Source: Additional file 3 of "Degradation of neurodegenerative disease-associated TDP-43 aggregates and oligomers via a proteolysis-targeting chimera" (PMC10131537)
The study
The authors test synthetic proteolysis-targeting chimeras (PROTACs), designed to bring the C-terminal part of the ALS-linked protein TDP-43 to an E3 ligase, in mouse Neuro-2a cells and in transgenic C. elegans.

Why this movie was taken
It is one of three example videos from the motility assay. The other two show the YFP-only control strain and the YFP-C-TDP-43 strain given PROTAC 2. The worm here is from the YFP-C-TDP-43 strain (IW33), which expresses a C-terminal fragment of human TDP-43 (residues 219-414) fused to YFP in all neurons. The caption names no drug; whether the worm received the DMSO vehicle is not stated. Assayed worms were one-day adults in PBS buffer, filmed with a stereomicroscope and CCD camera. The view is a single greyscale-looking panel with the worm dark on a grey background; no fluorescence is shown. A body bend was counted when the head crossed the mid-body. The printed clock runs from 00:00 to 00:30, matching the 30 s recording described (162 frames, roughly 0.19 s apart). Scale bar 1 mm.

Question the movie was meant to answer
How does a worm of this strain move in liquid, and how often does its body bend over 30 s?

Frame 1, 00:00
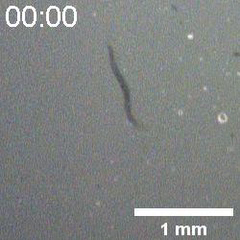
The nervous system and body-wall muscle of this adult *C. elegans* form a swimming machine whose output is the bending of the body. In wild-type worms, cholinergic motor neurons contract muscle on one side, dorsal or ventral, while driving GABAergic neurons that relax the opposite side. Stretch feedback carries each bend from head to tail. In liquid this normally gives broad C-shaped bends alternating at roughly 1.5-2 cycles per second.

Here every neuron is expected to carry YFP fused to TDP-43 residues 219-414, which includes the aggregation-prone, glycine-rich region and lacks most of the RNA-binding part. Such fragments are toxic to neurons in other models, so the assay asks whether the circuit can still produce fast, deep, regular bends. The fusion protein is not visible in this view; movement is the only readout.

At the start the worm, a little over 0.9 mm along its body and so adult-sized, holds a shallow S with slight opposing curves. Muscle contraction is therefore weakly asymmetric along its length. This could be a weak posture or a moment between strokes, which one frame cannot separate. One end thins and pales toward its tip. That could be the tapering tail, or the head, where the clear pharynx replaces the dark intestine, so head and tail stay open here.

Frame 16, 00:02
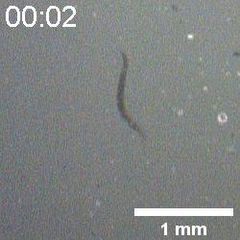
The motor circuit is generating alternating bends, so the opening shallow S was a moment between strokes rather than a fixed weak posture. The body behind the thin end curves toward one side, then the other, reversing five times in about 2.8 s. Dorsal and ventral muscle are therefore still being excited in turn, so transmission to muscle persists on both sides. That gives roughly 0.8 cycles per second.

The strokes are shallow, forming open C or S curves. The thin, pale end sweeps about 0.3 mm from side to side and the thicker end about 0.2 mm. The worm shifts only about 0.1 mm, toward the thin end, so these bends yield little net thrust. A leading end that sweeps widest is what a head would do in forward swimming, although its taper could also suit a tail.

Weak drive from neurons burdened by the TDP-43 fragment could limit bend depth while sparing rhythm, but that is a guess; this movie alone cannot separate it from individual variation.

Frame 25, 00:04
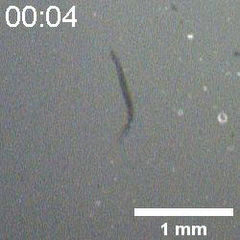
The motor circuit keeps its rhythm, and now shows that its bends travel along the body. Each bend starts near the thin end and moves toward the thicker end: one curve shifts from just behind mid-body into the far third while the opposite curve forms behind it, and a second curve follows the same path. The thin end swings to one side, back, and over again within about 1.7 s, so the cycle stays near 0.8 per second. Neighbouring motor neurons and muscles are therefore still coupled in sequence.

This direction favours the thin end as the head. In forward swimming, B-type motor neurons pass bends from head to tail. Backward swimming, which in wild type uses A-type motor neurons under AVA command, would make the thin end the tail, but is normally the rarer state. Resolution is too low to settle it by shape.

Bends remain open and the worm makes little headway. The propagating rhythm is thus preserved better than the depth of bending, though the cause remains unproven.

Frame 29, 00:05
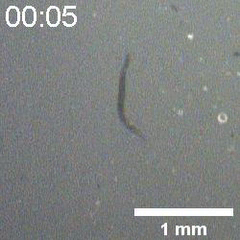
The motor circuit completes about one half-cycle here, reversing the curvature in roughly 0.6 s. This implies a little under one full cycle per second, consistent with the earlier estimate and slower than typical wild-type swimming. The first bend deepens into an open C, then its peak moves from the thin end's side of mid-body to the middle and flattens toward the thicker end. Before it has gone, the thin end flicks about 0.3 mm to the other side and starts the opposite C. Excitation of one muscle side is therefore handed to the next segments while the opposing side is recruited behind it.

Again the wave starts at the thin end, so forward swimming with that end as the head becomes more plausible, though backward swimming remains possible. If the scoring rule counts the head crossing the body's midline, shallow strokes like this would still count. The worm makes almost no headway.

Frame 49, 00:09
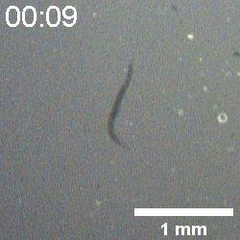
The motor circuit sustains its rhythm without pausing. The thin end changes sides at least six times in nearly 4 s, or about 0.8 cycles per second as a minimum, in line with the earlier rate. Both muscle sides still take turns, but the two bends do not travel equally well. One curve passes mid-body and persists as a hook at the thicker end, producing the deepest C so far at 00:07. The opposite curve starts strongly near the thin end, yet is nearly flat by mid-body in that same stroke. Drive or stretch-feedback coupling may be weaker on one side, though a turning bias or sparse sampling could also explain this.

The worm advances about 0.1 mm toward the thin end while nearby particles stay put, so the bends do yield slight thrust. This fits waves running the opposite way, but still does not prove that the thin end is the head.

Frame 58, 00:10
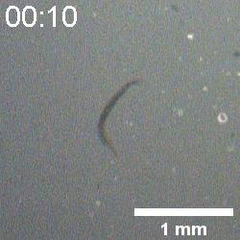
The motor circuit completes one full cycle in about 1.3 s (roughly 0.75 per second), matching the earlier rate. The bend near the thin end reaches mid-body as an open C, moves into the far half within about 0.5 s, and ends as a hook at the thicker end. Meanwhile the thin end crosses over, starts the opposite bend, and crosses back.

The unequal travel of the two bends now repeats, which makes sparse sampling a weaker explanation. The opposite curve is clear behind the thin end but shallow at mid-body and nearly gone before the far third. The next favoured-side bend therefore begins while the old hook persists, and the two join into the current C. One muscle side is probably driven or relayed less effectively; normal turning bias remains possible.

Compared at the same stroke phase, the worm has shifted about 0.1 mm, partly sideways but toward the thin end, so that end is more plausibly the head.

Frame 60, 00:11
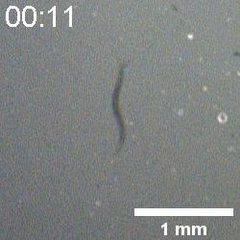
The motor circuit relays the favoured-side bend onward while starting the opposite bend behind it, within about 0.4 s. The bend's peak moves from roughly a third to just past half of the body length, measured from the thin end, and becomes shallower. By the end, the region behind the thin end curves the other way, turning the open C into a mild S. Neighbouring segments are therefore being driven out of phase, as expected if muscle on one side is contracting ahead of where the other side is still active.

The two peaks sit about 0.4 of a body length apart, implying a full wave a little shorter than the body. In other work, wild-type swimmers carry a wave longer than the body and crawlers a shorter one (PMC4277086), but the YFP-only worm in the companion movie also swims with a wave of about 0.9 body lengths, so this spacing is not by itself a sign of slow relay. The thin tip barely shifts while the body behind it swings about 0.2 mm, so this reversal is mainly rebending, with little evidence of thrust.

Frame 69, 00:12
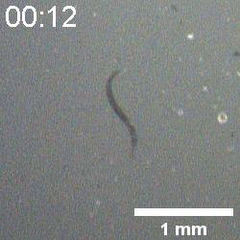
The motor circuit completes roughly one more cycle in about 1.5 s, at the slow end of its earlier rate. The bend opposite the favoured side first strengthens behind the thin end, then moves toward mid-body while flattening, and is almost gone there after about 1 s. The thin end then swings about 0.3 mm the other way and starts the favoured bend. This joins the curve still held near the thicker end, so muscle on one side appears active along nearly the whole body, producing a deep C. Within a few tenths of a second the thin end reverses, leaving an S with the favoured curve pushed toward the thicker end.

The side difference has now repeated, strengthening the case for weaker relay of one bend, though a normal turning bias still fits. The deep C shows that muscle can still contract strongly, and that the wave shape varies through the stroke. Net displacement remains small.

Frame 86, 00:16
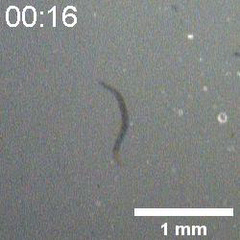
The motor circuit now drives the previously weak bend strongly past mid-body, so muscle on that side and its nerve supply can still respond well. Around 00:14 this bend reaches the thicker end as a shallow curve. By 00:16 its successor forms a deep C centred near mid-body, swinging the thicker end about 0.2 mm across. This corrects the earlier idea of consistently weak relay on one side: the side difference varies from stroke to stroke, so changing motor drive or steering fits better than a fixed one-sided defect.

The rhythm continues at about 0.7 cycles per second, with the thin end changing sides about five times. Between the two deeper postures, the body carries shallow, alternating curves, so bend depth varies more than rhythm.

The worm advances about 0.1 mm toward the thin end. Because wild-type reversals are usually brief, such persistent motion makes forward swimming, with the thin end as head, more likely. The role of the TDP-43 fragment remains untested here.

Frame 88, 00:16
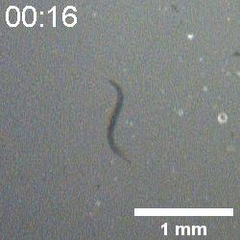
The motor circuit passes two opposite bends along the body together within about 0.4 s. The previously weak bend moves from mid-body into the third nearest the thicker end and stays clearly curved. Behind it, the favoured bend grows from a slight turn at the thin end into a firm curve, turning the open C into an S. Each peak travels at least 0.2 mm, so excitation seems to be relayed on both muscle sides. This supports stroke-to-stroke variation in the weak bend over a fixed one-sided defect.

The two apexes lie about 0.4 mm apart, implying a wavelength near one body length. That is a little shorter than published for wild-type swimmers, but the YFP-only worm of the companion movie carries a similar wave, so it does not point to slow relay. With almost no net advance, the interval shows mainly rebending, and the wave still starts at the thin, probable head end.

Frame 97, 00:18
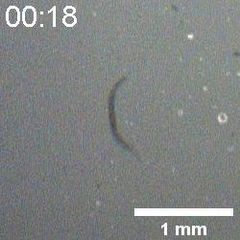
The motor circuit completes about one more cycle in roughly 1.5 s, keeping its slow rhythm. The strong weak-side bend of the last stroke finishes its journey as a hook at the thicker end, which persists for about 1 s, but its successor fails to travel. The thin, probable head end swings over and starts this new weak-side bend firmly. As its peak nears mid-body it flattens, leaving the worm almost straight at 00:17. A shallow favoured-side curve lies ahead of it in the thicker half, and spreads to the thicker tip as the old hook there lets go. When the thin end flicks back and starts the next favoured bend, the two join within about 0.4 s into a C spanning most of the body.

This C therefore forms from two successive same-side bends after the opposing one dies out, unlike the single long wave of typical wild-type swimmers. Motor neurons probably relayed that bend less strongly, or still-active muscle on the favoured side outweighed it. The side difference thus varies between strokes but keeps returning, as a turning bias could also produce. Net advance is negligible.

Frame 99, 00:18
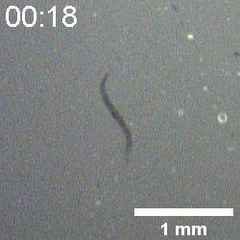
The motor circuit ends the whole-body C by passing the favoured-side bend toward the thicker end while starting the opposite bend behind the thin, probable head end, all within about 0.4 s. The handover is sequential. Only the thin tip has begun to turn back halfway through, with the favoured curve already beyond mid-body. The region behind the tip then bends firmly the other way, leaving an S with a nearly straight middle. Muscle on the favoured side has therefore relaxed through mid-body by then, so it can switch off promptly, and lingering contraction is unlikely to explain every failure of the weak-side bend to travel.

The two peaks now lie about 0.6 mm apart, wider than the roughly 0.4 mm at 00:16, so the wave is closer to the long swimming form and its length varies between strokes. Whether this new weak-side bend passes mid-body is not yet visible. Both ends swing 0.15-0.2 mm to the same side, with no clear forward progress.

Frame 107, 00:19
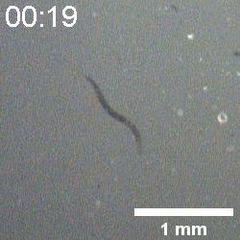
The motor circuit completes about one more cycle in roughly 1.5 s, and answers the last note's question: the weak-side bend does pass mid-body, but only as a shallow curve. It is firm behind the thin, probable head end and flattens as it moves back. Even so, the favoured-side hook at the thicker end straightens as this happens. When the thin end flicks over within about 0.4 s, the new favoured bend therefore has nothing to join, and it travels alone to mid-body. The whole-body C at 00:18 is thus not obligatory; it seems to require the older curve to persist.

The thin end then starts the weak-side bend again. Compared with the similar stroke phase at the start, the body axis has turned about 20° toward the inside of the favoured bend, with almost no advance. That supports steering or turning bias as the source of the side difference, although the two postures do not match exactly. Any TDP-43 contribution remains untested.

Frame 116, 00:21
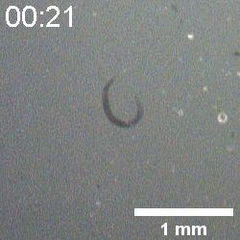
The motor circuit makes its deepest bend so far, on the favoured side, and spends most of about 1.5 s on it instead of completing a full cycle. The weak-side bend first flattens before crossing mid-body, leaving the worm nearly straight. The thin, probable head end then swings over, and its new favoured bend joins the slight same-side curve still present near the thicker end. Over the next 0.9 s or so both ends curl inward until they lie about 0.3 mm apart, and the shape then barely changes. One muscle side is probably active along almost the whole body while the opposing side is relaxed.

The early emphasis on shallow bending therefore does not reflect a fixed limit on muscle output. In wild type, head and neck motor neurons can drive deep, usually ventral, omega-like turns; this resembles one, so a steering command is a plausible guess. Nothing here tests the TDP-43 fragment's effect.

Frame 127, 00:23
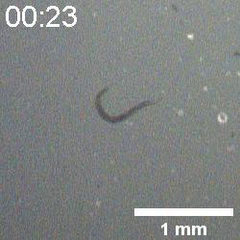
The motor circuit interrupts its regular rhythm to prolong the deep favoured-side bend, then releases it in sequence. The thin end first curls further into a tight hook and holds it for more than half a second, reaching within about 0.2 mm of the opposite flank. As the hook opens, the thicker end curls inward, nearly closing the body into a ring. The thin end then swings outward within about 0.6 s, leaving the bend in the far half. Muscle near the thin end has therefore relaxed while segments farther along remain contracted, so the wave still travels the same way. With the previous interval, this single bend occupies nearly 3 s, lowering the bend count without weak contraction. It also reorients the thin end by roughly 50° toward the favoured side, as an omega-like turn would. Prolonged drive to one side or delayed switching to the other could explain the hold.

The extended thin end looks fine and faint, which could suggest a tail. However, it stays pale over about its first 0.15 mm even while nearly still, as the clear pharynx region would, and in the companion YFP-only and PROTAC-treated worms the paler end also leads both the waves and the advance. It is therefore more probably the head, so this fits a head-led turn.

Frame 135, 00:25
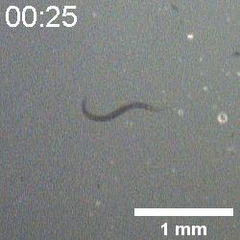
The motor circuit recovers its ordinary rhythm straight after the prolonged deep bend, completing about one cycle in roughly 1.5 s. The thin end first starts a small weak-side bend, which flattens within about 0.4 s without reaching mid-body. The thin end then curls back, and its new favoured bend joins the curve still held near the thicker end to form a C. Unlike the last C, this one stays open, with the ends about 0.5 mm apart, and is released within a few tenths of a second. The thin end swings out again and the weak-side bend builds firmly, leaving an S as the favoured curve shifts toward the thicker end.

The long bend was therefore a transient episode, not a lasting failure to switch sides, and probably reflects altered descending drive or a turn. The thicker end, probably the tail, stays hooked toward the favoured side throughout, so the deep bend clears from the front of the body well before it clears from the rear. The thicker end moves out about 0.1 mm mainly because its hook opens, so there is no clear thrust.

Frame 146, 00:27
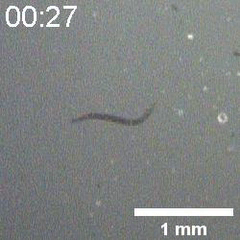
The motor circuit completes about one and a half cycles in roughly 2 s (about 0.75 per second), and this time two successive weak-side bends have different outcomes. The first flattens as it nears mid-body, and when the thin end flicks over, the new favoured bend joins the older hook in a shallow, open C. The thin end then swings back within about 0.4 s, and that favoured bend is not seen travelling as a separate curve. The next weak-side bend deepens as its peak reaches mid-body, then continues, shallower, into the third nearest the thicker end. The hook there straightens meanwhile, so the following favoured bend stays separate and leaves an S.

Relay on the weak side can therefore fail and succeed on consecutive strokes. This favours fluctuating motor drive or feedback over a fixed lesion, without excluding a TDP-43 effect on reliability. The thicker end, probably the tail, swings about 0.3 mm as its hook lets go, so the shift is largely uncurling and thrust remains unresolved.

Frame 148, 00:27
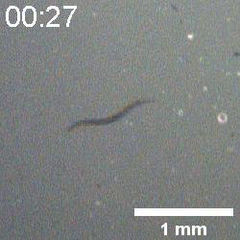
The motor circuit relays the favoured-side bend past mid-body as a separate curve within about 0.4 s, while the weak-side bend ahead of it moves out toward the thicker tip. The favoured peak goes from roughly 30% to just past half of body length, measured from the thin end, and flattens on the way. Loss of depth during travel is therefore not confined to the weak side, which fits reduced drive or feedback along the body, although fluid drag and normal variation could also contribute. In the YFP-only and treated companion worms, bends also become shallower from the leading end to behind mid-body, so some fading is ordinary for swimming.

By the end, the thin end has begun the next weak-side bend, so the body carries three shallow, alternating curves. Successive muscle groups are active out of phase over less than a body length, as in the shorter-wave strokes seen earlier. The thin tip barely moves while the region behind it swings about 0.2 mm, so this is rebending with no clear thrust.

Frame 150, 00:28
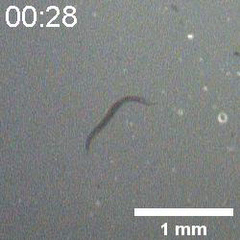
The motor circuit lets a favoured-side bend die out in transit, the failure seen until now mainly on the weak side. Over about 0.4 s this bend, just past mid-body at the start, flattens almost in place and leaves that region nearly straight, without visibly reaching the thicker tip. Behind it, the new weak-side bend deepens as its peak moves from roughly 17% to 27% of body length, measured from the thin end, while the older weak-side hook persists at the thicker end. The two weak-side curves now flank a straight middle, making an open C in place of three alternating curves.

Incomplete relay is therefore not specific to one side, which further weakens the idea of a fixed one-sided defect. Fluctuating drive or stretch feedback, or muscle activity partly cancelling between the two sides, could explain it. The thicker end sweeps about 0.3 mm as the middle straightens, but the worm gains no clear headway.

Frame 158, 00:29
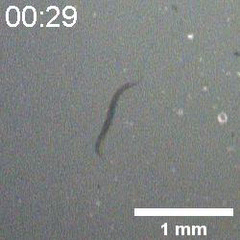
The motor circuit completes about one cycle in roughly 1.5 s, keeping its slow rhythm, but neither bend travels clearly beyond mid-body. The weak-side bend reaches the middle at little more than half its starting depth and then fades there, while the thin end flicks over and forms a firm favoured-side bend. That bend is shallow by mid-body, as the thin end swings back and starts the weak-side bend again. The fading seen on each side in separate strokes now occurs within one cycle, which fits fluctuating drive or feedback along the body.

The thicker end, probably the tail, holds its weak-side hook throughout, so muscle there does not visibly alternate. Because the waves die before reaching it, weak relay could leave the tail muscle without a new command to switch; lasting contraction on that side is the alternative.

At a similar stroke phase the body axis has turned about 25° toward the favoured side with negligible advance, again supporting a turning bias.

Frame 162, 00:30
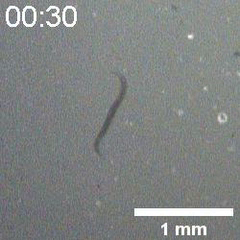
The motor circuit closes the recording with another half-cycle of about 0.75 s, at its usual pace, and again the weak-side bend fails in transit. Its peak moves from roughly a quarter of body length to nearly mid-body, measured from the thin end, but loses about two thirds of its depth within about 0.6 s and leaves the body there almost straight. The thin end then flicks over, fastest in the last 0.2 s, and starts the favoured bend. Opposing muscle is thus recruited promptly even when the previous bend is not relayed.

The thicker end keeps its weak-side hook and stays almost in place, so there is no thrust. If the thin end is the head, as seems probable, scoring head crossings would still count these strokes even though the rear body hardly takes part.

Overall, the rhythm of roughly 0.7-0.8 cycles per second suggests about 20 cycles in 30 s, with one long deep bend interrupting it. Rhythm generation outlasts reliable relay, probably through fluctuating drive or feedback; what the TDP-43 fragment contributes cannot be read from this one worm.

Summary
In *C. elegans*, motor neurons contract dorsal and ventral body-wall muscle in turn, and stretch feedback carries each bend along the body. Here every neuron is expected to carry the YFP-C-TDP-43 fragment, which is not visible in this view.

The circuit kept alternating at roughly 0.7-0.8 cycles per second, with waves always starting at the thin, pale end, which is probably the head. Travel along the body was less reliable: some bends passed mid-body (00:16), while others flattened on the way (00:17, 00:28-00:30). When a weak-side bend died out, two successive favoured-side bends often merged into one C (00:18). Bend depth also varied, from shallow curves to a nearly closed ring, when one favoured-side bend lasted nearly 3 s (around 00:20-00:23) before the rhythm resumed by 00:25.

The body moved only about 0.3 mm net, toward the thin end and mostly in the first 10 s. The body axis meanwhile turned by roughly 140° toward the favoured side, mostly after 00:18.

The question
The movie clearly shows how the worm moves: slow, alternating bends of uneven depth that travel unevenly, turn the worm and give little thrust. The start, 00:10, 00:18 and 00:25 show these postures, and 00:21-00:23 shows the long bend.

The thin end completed about 20 cycles, or about 40 half-strokes if each side is scored, with a few lost to the long bend. If the thin end is the head, this is also the head-crossing count. The YFP-only worm in the companion movie bent about twice as fast (near 1.5 cycles per second) and moved about 1.4 mm; the PROTAC 2-treated worm bent at about 1 cycle per second and moved about 1 mm. One worm of each kind cannot attribute the difference to the fragment or the drug, and this worm's treatment is not stated.

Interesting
1. The wave-starting end has a fine taper that could suggest a tail and backward swimming, but it is probably the head. It is pale over about 15% of the body, where the clear pharynx would lie, and in both companion worms the paler end likewise leads the waves and the advance. Confidence is moderate to high. Imaging the YFP-marked nerve ring would settle it.

2. The rhythm persists while bends fade in transit on both sides. Behind mid-body the bends keep only about 30% of their depth near the head, against 45-50% in the two companion worms, so some fading is ordinary and this worm shows more. Relay or stretch feedback may be weakened separately from rhythm generation. The fading is visible; its cause is a guess. Curvature maps from many control and IW33 worms, with motor-neuron calcium imaging, would test this.

3. Favoured-side bends persist, merge and coincide with sustained turning, and the long bend resembles an omega-like turn led by the head. Deep curls also occur in both companion worms, so they are not specific to this strain. Steering bias or uneven neuronal impairment could explain the asymmetry. Confidence is moderate for the bias, low for its cause. Following individual worms with dorsal and ventral sides identified would show whether it is stable.

